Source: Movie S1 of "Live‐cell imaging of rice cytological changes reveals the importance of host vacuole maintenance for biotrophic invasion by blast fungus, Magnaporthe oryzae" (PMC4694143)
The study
The authors film living rice leaf sheath epidermis inoculated with fluorescent strains of the fungus, and ask how the fungus and the structures inside the host cells (cytosol, vacuolar membrane, plasma membrane) change during infection.

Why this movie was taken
It is a test of a new long-term imaging method. Hand-sliced inner epidermis of the leaf sheath was laid on agarose, inoculated with conidia (spores) of a compatible strain (able to infect this rice), and later covered with silicone oil and a coverslip. The fungus (TmC line) makes the red fluorescent protein mCherry in its cytosol; the movie is shown in greyscale as a single panel. No host marker is mentioned in the caption. Each frame is a stacked confocal z-series, one every 30 min, 97 frames, from 18 h after inoculation for 48 h at 25 °C. Scale bar 20 µm.

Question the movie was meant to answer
Can one infection site be followed for this long in living tissue, and what does the fungus do there, when and where?

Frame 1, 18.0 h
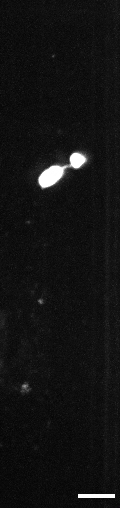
The system is a rice leaf-sheath epidermal cell layer, unlabelled and nearly dark here, under attack by *Magnaporthe oryzae*, whose cytosolic mCherry shows where fungal cytoplasm is. At 18 h the fungus appears poised at the surface: a spindle-shaped conidium about 17 µm long has put out a short, thin germ tube ending in a rounded body about 8 µm across, its appressorium. Both bodies are full of mCherry, so the spore has not yet visibly emptied, though saturation hides finer differences. The germ tube is dim, either because it is so narrow or because it holds little cytoplasm.

In other work, the appressorium draws on spore reserves, builds glycerol-driven turgor behind a melanized wall and pushes a penetration peg through the cuticle and cell wall. The peg becomes a thin primary hypha, then bulbous invasive hyphae that grow wrapped in host plasma membrane and later cross into neighbouring cells, while the conidium normally dies in an autophagy-dependent way (PMC11808454).

No hypha is visible beyond the appressorium, so invasion has not detectably begun; a peg could be too fine to see. The faint specks, and faint straight lines parallel to the cells' long axis, are probably host autofluorescence; the lines may mark side walls. The movie will test whether this tissue supports the whole sequence for 48 h, and when each step occurs.

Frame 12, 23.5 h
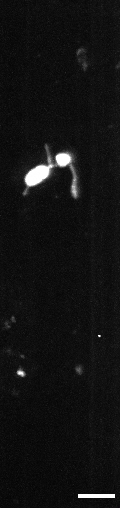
The fungus has probably breached the host wall. Between 19 and 20 h its appressorium put out a thin hypha, already about 7 µm long at first sight, which extended roughly 2-3 µm/h, then about 6 µm in the last hour, reaching some 19 µm. Its far end has thickened and brightened since about 22.5 h. I read this as a primary hypha beginning to change into a bulbous invasive hypha. Flattening of the z-series hides depth, so entry is inferred.

The spore is still active too: a bud on the germ tube at 19 h became a straight branch, now about 12 µm, and a shorter process emerged from the conidium's opposite end around 21-21.5 h. Both stay slender, so they are probably secondary germ tubes on the surface. The conidium remains saturated with mCherry, giving no sign of emptying. Small specks shift between frames away from the fungus, perhaps autofluorescent host material carried by cytoplasmic streaming.

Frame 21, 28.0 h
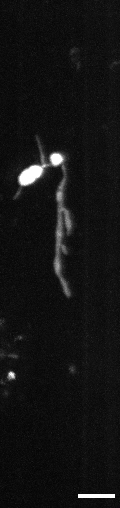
The fungus has moved from entry to rapid colonization. Its hypha sped up to about 14 µm/h between 24 and 26 h, slowed to roughly 7 µm/h as the first branch formed, then recovered, reaching about 75 µm. A side bud at 26.5 h, some 35 µm behind the tip, became a roughly 13 µm branch running parallel to its parent; a second bud is visible at 28 h. Such subapical branching suggests new sites of polarized secretion, letting the fungus feed along more of the cell.

The surface germ tubes gained only a few micrometres, so the invading hypha probably draws on host nutrients as well as spore reserves. The appressorium's saturated area shrinks by about a third, mostly by 26 h and thus while the hypha speeds up, as expected if its cytoplasm is moving into the hypha; the conidium remains saturated and shrinks less.

The swelling I called incipiently bulbous stayed behind as the tip advanced, and the hypha is still mostly slender, so that transition is partial at best. After 27 h the tip grew obliquely from a slightly swollen end, possibly deflected by an unlabelled host structure; crossing into a neighbour cannot be judged.

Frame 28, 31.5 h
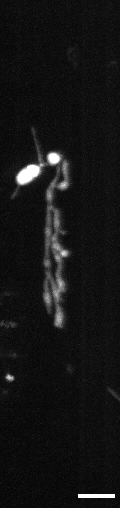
The fungus has switched from lengthening to filling space, probably because it has met the limits of its first host cell. Its leading tip advanced about 16 µm by 30 h, then stopped, ending blunt and swollen, while the branches behind it kept growing. The second branch ran alongside the parent, and a third, visible at 30 h, extended on the other side. A bud near the appressorium grew out sideways, then turned sharply back and ran antiparallel. As it emerged, the older hypha shifted about 3 µm the other way, as if the branch were pushing off a side wall.

The narrow, parallel layout suggests confinement in one elongated epidermal cell. Two very faint lines, there before the fungus arrived and about 14 µm apart, run along the edges of the hyphal bundle; they are probably autofluorescent side walls, although walls carry no label. In other work, hyphae swell at a cell wall and pause before crossing through a constricted peg (PMC11808454); no crossing is visible here. Segments now look thicker and beaded, supporting a gradual bulbous transition.

The spore and appressorium remain saturated. A thin filament entering from the field's edge since about 30.5 h is probably another fungus.

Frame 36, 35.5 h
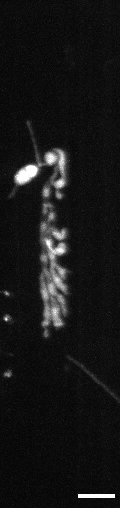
The fungus has packed what is probably its first host cell, and may now be breaching the end wall. Its lateral branches multiplied fastest by about 33.5 h, growing obliquely until their ends lined up along one side. The third branch reached the same level as the stalled leading tip by about 33 h; two tips halted at one line strengthen the case for a wall there. That branch swelled, and from 34.5 h carried a small bud beyond the line past a narrow, dim neck, about 6 µm out at 35.5 h. This fits a crossing peg, though the wall is unlabelled.

The appressorium dropped out of saturation between 34 and 35 h, and the conidium's edges are fading, so both are probably losing cytoplasm. Dark gaps in the oldest hyphae suggest vacuoles displacing cytosol, an alternative to my bulbous reading of beading, although younger branches are clearly thicker.

The separate filament advanced about 7 µm/h, obliquely and unbranched, probably as a surface germ tube.

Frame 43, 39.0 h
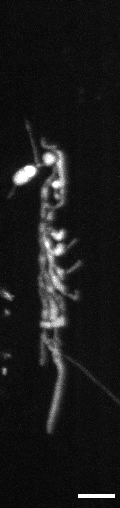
The fungus has very probably crossed into a second cell and is racing through it. The neck at the end line held, and by 36 h a second dim neck appeared beneath the stalled leading tip, while hyphal ends behind the line spread into a nearly continuous bar. Two constrictions with swelling behind them strongly support crossing pegs through a wall. The first bud curled sideways, then straightened into an evenly slender hypha that sped up from about 17 µm/h to over 30 µm/h, reaching almost 60 µm past the line. This exceeds its pace in the first cell, perhaps because the whole network now supplies cytoplasm to one tip. A second hypha joined by 39 h.

From 36 h, side-branch tips also sent out thin, dim extensions. They passed the faint line bounding the filled cell and slowed or halted near the next faint line, some 8 µm beyond, by about 38-39 h. This suggests entry into a lateral neighbour and a stall at a boundary, though the lines are not proven walls. Another branch curled around the appressorium.

The conidium remains bright, showing distinct lobes, so emptying is slow. The separate filament has stalled; its overlap with the new hypha does not establish contact.

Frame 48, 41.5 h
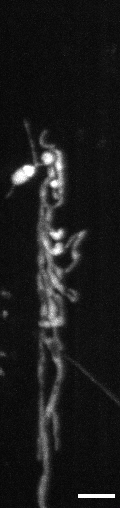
The fungus is repeating its first-cell programme in the second cell: it explores quickly with slender hyphae, then branches behind the tip. Its leader kept up roughly 35 µm/h and left the field by 40.5 h, after more than 90 µm of straight growth without an obvious stop, so this host cell appears long. The second hypha followed at about 20 µm/h.

By 41 h the leader had a side branch some 50 µm beyond the presumed wall, which lengthened from about 10 to 20 µm in half an hour. The branch arose just behind a dim stretch that appeared at 40.5 h, perhaps marking a septum or vacuole. The leader beyond shifted about 3 µm the opposite way, probably pushed by the branch.

The lateral tips stayed slower. One swelled by 40.5 h, then turned along the cell axis and grew toward its neighbour's tip; they now overlap, but fusion cannot be judged. Lateral entry remains unproven.

The conidium is emptying unevenly: by 41 h the part away from the germ tube has dropped out of saturation, while the lobe beside the germ tube has not. *M. oryzae* conidia are three-celled (PMC11808454), so its cells are probably losing cytosol one after another.

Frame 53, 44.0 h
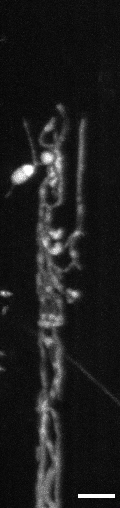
The fungus has very probably opened a second invasion front, in the cell alongside the first. One of the slow lateral tips straightened after 41.5 h and ran parallel to the first cell, about 60 µm in 2.5 h, slowing from roughly 32 to 21 µm/h. This sudden switch to fast, straight growth repeats what followed the end-wall crossing and strengthens lateral entry, though surface growth remains possible without a wall marker. The other lateral branches stayed short; one swelled and brightened by 44 h.

Near the appressorium, a new branch emerged at 42.5 h and initially grew at 16-18 µm/h, then slowed as its tip hooked, perhaps at another wall.

In the second cell, branches and followers now run side by side within about the first cell's width, so exploration is giving way to filling. Older hyphae look dimmer and more gapped, probably through vacuolation or septation. A bright body below the appressorium peaked at 43 h, then abruptly faded, perhaps by losing cytoplasm.

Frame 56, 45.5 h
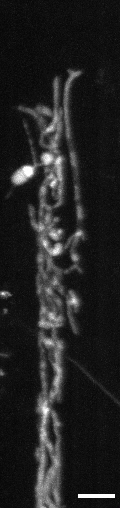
The fungus is now leaving its first host cell along both flanks, probably into the neighbours on either side. The swollen lateral branch proved to be a staging point: from about 45 h it sent out a slender hypha parallel to the cell axis, growing at roughly 20 µm/h. On the opposite flank a bud at 44.5 h emerged sideways, then turned along the axis, reaching nearly 20 µm. This repeated pattern strengthens lateral crossing, though surface growth is not excluded.

The earlier lateral hypha advanced at about 25 µm/h until 45 h, then stopped and its tip forked, perhaps at an obstacle. Its shaft had bowed 6-7 µm toward the first cell, so it is not anchored along its length.

Near the appressorium the looped branch straightened and passed about 14 µm beyond the former hook; either it has crossed the wall I suggested there or no wall stood in its way. Another tip spread sideways past the first cell's flank; its parent is unclear. The second cell changed little.

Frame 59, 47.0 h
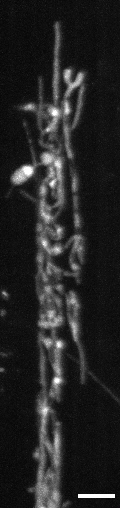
The fungus is probably leaving its first cell through the opposite end as well. Near the appressorium, the straight hypha accelerated from about 16 to 25 µm/h, gaining nearly 30 µm. Behind it, hyphae swelled and lined up beneath a narrower, dim stretch, and a second slender hypha passed the same level at 46.5 h. This resembles the first end-wall crossing and favours a wall there.

On the flank, the staging-point hypha also accelerated, from about 13 to 23 µm/h, as its base thickened. The forked hypha's two tips swelled but barely advanced; by 46.5 h it had instead branched some 20 µm behind the fork. That branch turned along the axis at roughly 30 µm/h, restoring growth beside the blocked front.

On the other flank, the recent branch shifted, thinned and was reduced to a faint oblique filament by 47 h, weakening my case for entry there. The appressorium and conidium continue to dim gradually.

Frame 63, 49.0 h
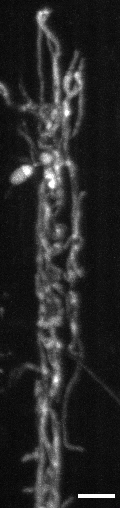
The fungus's fast explorers on three fronts have met obstacles, probably host walls, and it is working past at least one. Beyond the appressorium, the leading hypha stopped advancing by 47.5 h, veered 8-9 µm sideways, then swelled and kinked along its shaft, as if still elongating against a block. Its follower reached the same level by 48.5 h, supporting an end wall there.

On the flank, the fork's arms curled into a ring by 48 h (fusion cannot be judged). A thin, dim extension then passed the front where they had stalled, reaching about 11 µm by 49 h, with a second beside it, a pattern that fits wall crossing. The staging-point hypha sped up to nearly 30 µm/h, then bowed and turned sharply sideways.

A sideways hypha left the field, and the second cell's network sent a roughly 19 µm lateral branch within half an hour, as a bright swelling at its base dimmed, perhaps supplying cytoplasm. The faint oblique filament vanished by 47.5 h, further weakening that proposed entry.

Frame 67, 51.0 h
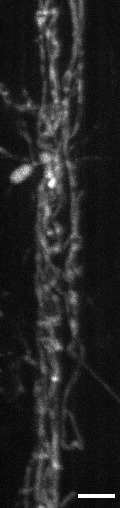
The fungus has broken out past three obstacles and seems to be pumping cytoplasm forward. On the flank, the two extensions beyond the ring sped up to about 25 and 50 µm/h, nearly parallel, and left the field by 50 h. The ring stayed bright until 49.5 h, then dimmed abruptly as they ran on, so its swollen arms probably acted as reservoirs whose mCherry-filled cytosol was drained or displaced by vacuoles.

Beyond the appressorium, swollen tips merged into a bar across the suspected end wall. A small projection passed it at 49.5 h, and slender hyphae reached the field's edge by 50.5 h, repeating the first end-wall pattern.

The staging-point hypha stayed blocked, so it branched behind the bend by 50.5 h; the branch met the stalled tip by 51 h, with fusion unproven. A stub beside the second cell turned along the axis and left the field, while the longer branch faded into faint pieces. Older hyphae look dimmer and more gapped, probably from vacuolation, though bleaching may contribute.

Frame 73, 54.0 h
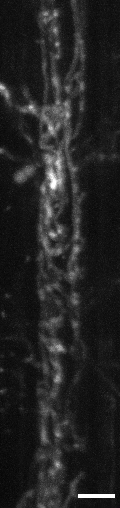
The fungus is redistributing its cytosol more than it is extending, while its surface structures probably slip out of the imaged depth. The conidium dimmed only slightly until 52 h, then lost about half its signal by 53.5 h. The separate surface filament, steady until 52 h, vanished over the same hour and a half, whereas hyphae in the two colonized cells lost only about a fifth. Two apparently unconnected surface structures failing together point to a focus shift, so the abrupt drop is poor evidence for faster emptying, although slow emptying may continue beneath it. The body below the appressorium stayed saturated and an adjoining hypha brightened by 54 h.

The sideways hypha that had left the field thickened and brightened, and a swelling at its base peaked near 53 h, suggesting that it now receives cytoplasm. The blocked staging-point hypha instead faded along its shaft while the branch behind its bend swelled.

Faint filaments fanned out beside the appressorium by 52 h, then blurred. At 52.5 h a faint, straight hypha about 27 µm long appeared at once along the cell axis near the fading oblique filament, then lengthened by about 25 µm in half an hour; it is perhaps inside another host cell, and may partly have come into focus. Beside the second cell, a stub grew back toward the first by about 10 µm, then slowed.

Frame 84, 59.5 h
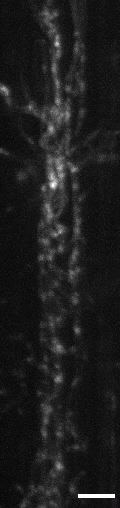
The fungus has largely stopped extending in view, and its colonized hyphae are probably ageing behind fronts now outside the field. The conidium loses about half of its remaining mCherry signal by 57 h and is a faint trace by 59.5 h, its last clear spot lying toward the end away from the appressorium. Its outline stays blurred and the surface filament does not return, so focus loss remains a likely part of the fading, and autophagic death or cytoplasmic withdrawal cannot be read from it. The bright body below the appressorium and a thin filament near the spore persist, so uniform bleaching is unlikely to be the whole cause.

In the first and second cells, continuous hyphae gradually break into bright beads, clearest along the first cell's flank. Expanding vacuoles, probably with septation, would confine cytosol to such pockets; dying compartments could look similar. Beyond the appressorium, one shaft stays continuous while its parallel partner fades, suggesting selective retention of cytoplasm.

The main new growth is faint: hyphae fan out opposite the conidium, with signal already at the field's edge at 54 h and clearer there by 58 h. Meanwhile, the faint straight hypha and the backward-growing stub both fade, without further visible advance.

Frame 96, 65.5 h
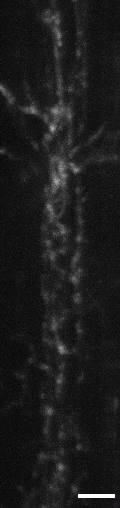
The fungus has settled into a slowly fading, largely stationary network, with most growth presumably continuing outside the field. Its hyphae keep their layout for six hours, and many bright beads in both colonized cells stay in place while the gaps between them remain dim, as expected if vacuoles and septa hold cytosol in pockets.

The older hyphae are not simply inert. Near the appressorium, dim spaces bounded by thin mCherry-containing rims change outline from hour to hour, perhaps remodelling vacuoles or shifting, overlapping hyphae. The bright body there stays prominent until about 62.5 h, then dims. Beyond it, the retained shaft becomes smoother as it fades, which makes dying compartments a less likely cause of its beading.

One oblique hypha opposite the conidium becomes clearer from about 62.5 h while most others dim, suggesting local cytoplasm supply, though a focus shift is possible. The widespread fading probably combines vacuolation, ageing and bleaching; host viability cannot be judged without a marker.

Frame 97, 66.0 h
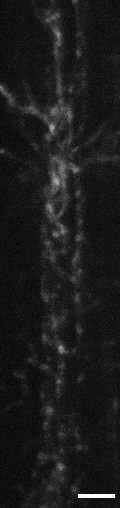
The fungus did not visibly extend or branch in this last half hour. Its network keeps the same layout in both colonized cells, and the bright beads hold their places. Near the appressorium, the thin-rimmed loops and a small cytoplasm-rich pocket change outline slightly and some oblique hyphae look fainter, but these differences are within frame-to-frame variation.

The retained beads suggest that many compartments still hold cytosol rather than having burst, though mCherry is stable enough to outlast metabolism, so this does not prove they are alive. Over 48 h, one site could be followed from appressorium through probable entry, filling of the first cell and spread beyond it, with new growth visible until about 58.5 h. The late quiet probably reflects fronts that have left the field and ageing behind them, but declining tissue or exhausted nutrients could also contribute.

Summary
*Magnaporthe oryzae* invades by cycles: a slender hypha explores, branches fill the space, tips swell at a barrier, and thin hyphae emerge beyond it. At 18 h the fungus was a conidium with an appressorium. A thin hypha appeared between 19 and 20 h and grew at 2-3 µm/h, then at up to 14 µm/h. Its tip stalled at about 30 h, and branches packed what was probably one elongated epidermal cell, between faint host lines about 14 µm apart. From 34.5 h, hyphae passed the presumed end wall through narrow necks, and the leader then ran at about 35 µm/h. Between 41.5 and 51 h the fungus spread along at least one flank and past the appressorium end, repeatedly stalling, swelling and breaking out. The conidium faded unevenly from about 41 h; its abrupt drop after 52 h coincided with loss of a separate surface filament, so it probably reflects focus more than emptying. Older hyphae became beaded, probably as vacuoles and septa confined cytosol. After about 58.5 h no clear extension was visible; the network faded in place until 66 h.

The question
The movie answers the first part clearly: one infection site was followed for 48 h, from the appressorium (18 h) to a branched network (51 h) that was still recognizable at 66 h. It answers what the fungus does, when and where, only partly. The filled first cell with a bud past its end (35.5 h), and the straight hyphae beyond that end and along the flank (45.5 h), show the sequence and timing well. Entry and wall crossing are inferred, because host walls and membranes are unlabelled and depth is flattened; a companion movie with labelled host cytosol shows the same stall, swelling and passage at a visible end wall. Fronts leave the field from 40.5 h, and surface structures probably leave the focal range after 52 h. Fungal growth does not prove living tissue: invasive growth also occurs in ethanol-killed sheaths (PMC5053420), and invaded cells normally die as the fungus moves on (PMC4802709). Host viability is therefore untested throughout.

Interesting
First, hyphae grew two to three times faster beyond the first cell than inside it. The filled network may supply the new tips. I am fairly sure of the speeds here, less of the cause; in the companion movie the rise was smaller, from about 17 to 28 µm/h. Laser-severing a hypha behind the presumed wall should slow its tip if supply matters.

Second, the swollen ring of hyphae on the flank lost about half its signal between 49.5 and 50 h as two extensions raced on, while neighbouring hyphae held theirs. Swellings may be cytoplasmic reservoirs, drained or displaced by vacuoles; I am moderately sure. Photoconvertible cytosolic protein plus a fungal vacuole marker would distinguish these.

Third, the conidium held abundant mCherry until about 52 h, long after probable entry, and the part away from the germ tube faded first. Its contents may outlast the invasion step, cell by cell, but stable mCherry could persist in a dead spore. I am confident of the persistence, not of survival, and the later loss cannot be separated from focus. Nuclear and viability markers, with autophagy mutants compared in deeper z-series, would test this.

